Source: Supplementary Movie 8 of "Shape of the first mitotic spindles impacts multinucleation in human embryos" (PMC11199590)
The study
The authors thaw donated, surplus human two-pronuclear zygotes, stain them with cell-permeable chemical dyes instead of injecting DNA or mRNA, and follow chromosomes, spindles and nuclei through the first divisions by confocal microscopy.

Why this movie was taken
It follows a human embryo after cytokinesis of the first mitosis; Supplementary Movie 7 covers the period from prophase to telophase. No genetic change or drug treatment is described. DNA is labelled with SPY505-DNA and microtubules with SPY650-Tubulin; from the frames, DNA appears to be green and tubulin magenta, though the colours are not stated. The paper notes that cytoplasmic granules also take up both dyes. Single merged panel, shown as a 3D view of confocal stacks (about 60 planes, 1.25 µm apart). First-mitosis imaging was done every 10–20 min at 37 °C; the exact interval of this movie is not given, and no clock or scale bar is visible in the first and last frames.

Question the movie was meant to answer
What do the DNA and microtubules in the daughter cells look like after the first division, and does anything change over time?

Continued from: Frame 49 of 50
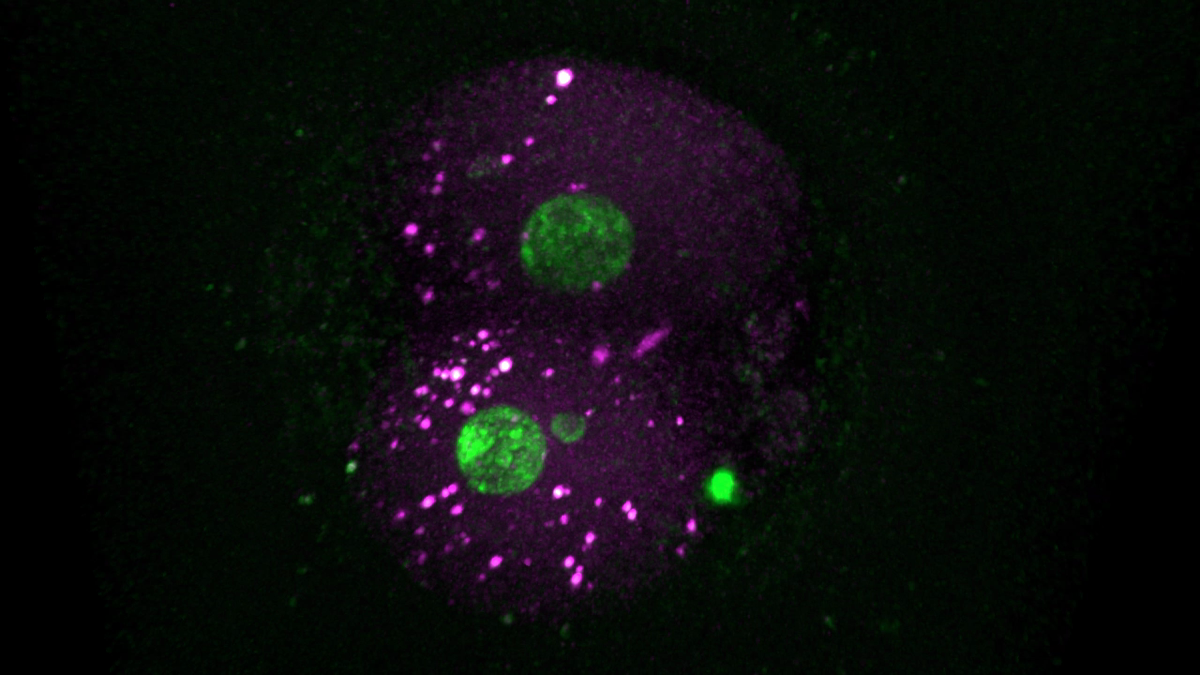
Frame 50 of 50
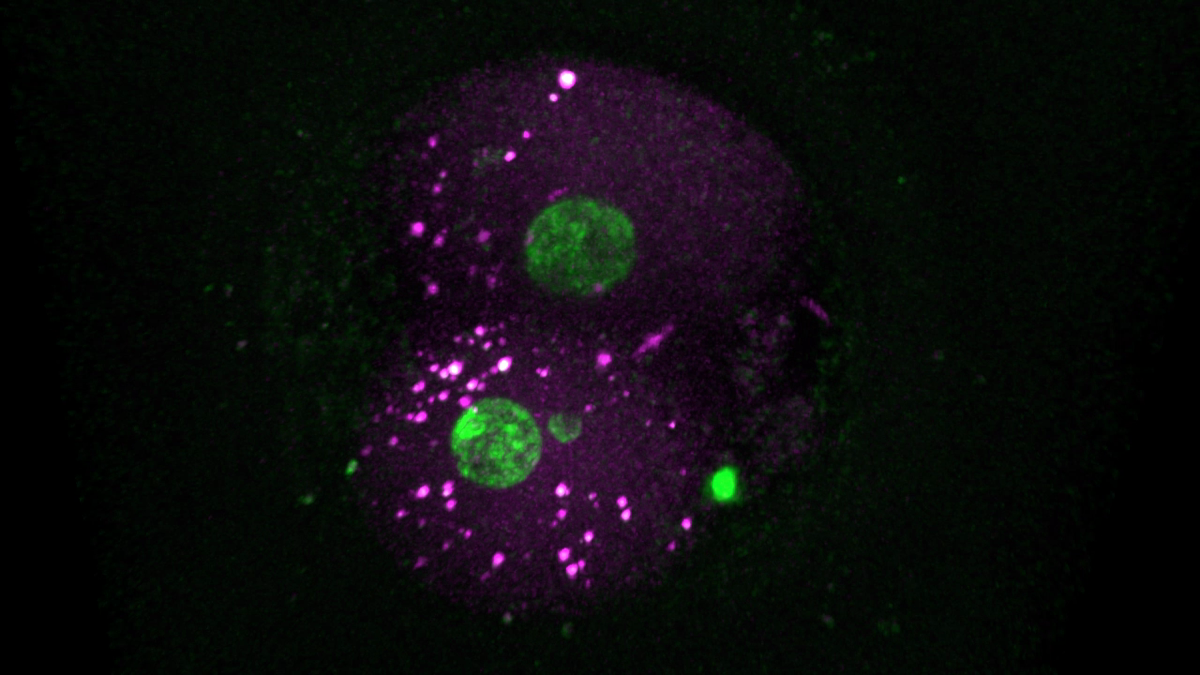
The daughter cells finish the movie in interphase, their chromatin still shifting inside nuclei that keep their size but move slightly closer together again. In the nearer nucleus the dense patch stays on the side away from the probable micronucleus but breaks into strands and a smaller clump, so it is a lasting yet changeable domain. The sister nucleus loses its brighter rim segment, which weakens my idea that chromatin was settling against the envelope.

The probable micronucleus keeps its small gap from the main nucleus, and its DNA still forms a cup around a dim interior. It has stayed separate since the first frame, consistent with its own envelope. The authors' description of a lagging chromosome explains its likely origin, though this movie starts too late to show it.

The tubulin bundle, with a thicker middle and tapered ends, is at its thinnest, about half its width in the first frame. A midbody remnant that slowly loses or compacts its microtubules would explain this better than an unchanging one, although tilt may contribute. The thin strand is a short dash again, favouring tilt over disassembly. Another tubulin rod is clear beside the small rounded bodies, possibly a polar body spindle remnant or a sperm tail.

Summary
After the first division, each daughter cell encloses its chromosomes in a nuclear envelope, and the nucleus then swells by protein import as chromatin loosens. The interval is not given; at 10–20 min per time point, with twelve time points each held for four or five frames (the last for one), the movie spans roughly 2–4 h. Both blastomeres stay in interphase from frame 1 to frame 50. The nearer nucleus widens by about 40%, steadily until frame 42. The sister widens by about 20%, nearly all of it by frame 24. The nearer nucleus starts smaller and clumpier, so it partly catches up, but it keeps coarse strands and a dense patch (frames 42–50). From about frame 19 the two nuclei also move toward the shared boundary, and the distance between them falls by about a fifth while the cytoplasmic granules do not follow.

A probable micronucleus, most likely from the lagging chromosome the authors report, is present in frame 1 and moves against the main nucleus by frame 15. It then stays just beside it, never visibly fusing, grows slightly from frame 24, and gathers its DNA into a cup by frame 42. The tubulin bundle between the cells persists, as expected of a midbody remnant, but loses about half its width. A compact DNA body appears by frame 24 and drifts to or beyond the cell edge. No new spindle or aster forms.

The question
The movie largely answers this. It clearly shows one main interphase nucleus per daughter cell, with mostly diffuse tubulin and one persistent bundle (frames 1, 15, 24 and 50). It also shows change: nuclei enlarge and converge, chromatin becomes finer, the bundle slims, and the probable micronucleus approaches but remains separate (frames 1, 15 and 50). The lagging chromosome is therefore not visibly taken back into the main nucleus during the movie.

The movie does not show how the probable micronucleus formed, whether it has an envelope, or whether either daughter is aneuploid. Total DNA signal rises in both nuclei, but the cytoplasmic dye signal rises too, so DNA replication cannot be told from dye uptake. Weak tubulin signal and bright dye-stained granules could hide fine interphase microtubules. One embryo seen from one angle cannot show how typical this is.

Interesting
1. *A persistent probable micronucleus.* A companion movie, probably of the same embryo, shows a chromosome left between the separating sets and then at the edge of the spindle remnant. In other human embryos, lagging chromosomes at this division also became micronuclei (PMC9643329). I am confident it is a separate DNA body and fairly confident of its origin; which chromosome it holds, and whether the nearer cell gains or loses DNA, is unknown. Staining for lamin and centromeres, and sequencing each blastomere, would test this.

2. *Unequal, converging sister nuclei.* The nearer nucleus is smaller and brighter throughout. Its greater brightness and smaller area roughly offset each other, so slower decondensation may be enough to explain the difference, though depth may dim the sister and the brightest signal is clipped. What draws the nuclei together is unknown; microtubules or actin are candidates. Depth-corrected DNA totals, single-cell sequencing and brief cytoskeletal drug treatment would separate these ideas.

3. *A compact DNA body appearing by frame 24.* It is very bright and seems to enlarge as it comes into view. It has no tubulin signal or tail, whereas most sperm heads in another movie of the study show signal in both channels and many have tails. Two fainter rounded bodies in the cleft are probably the polar bodies, so neither identity is secure. Confidence is moderate that it lies outside the blastomere by the end, and low on its identity. A membrane dye with full z-stacks would locate it, and genotyping the isolated body could identify its parental origin.

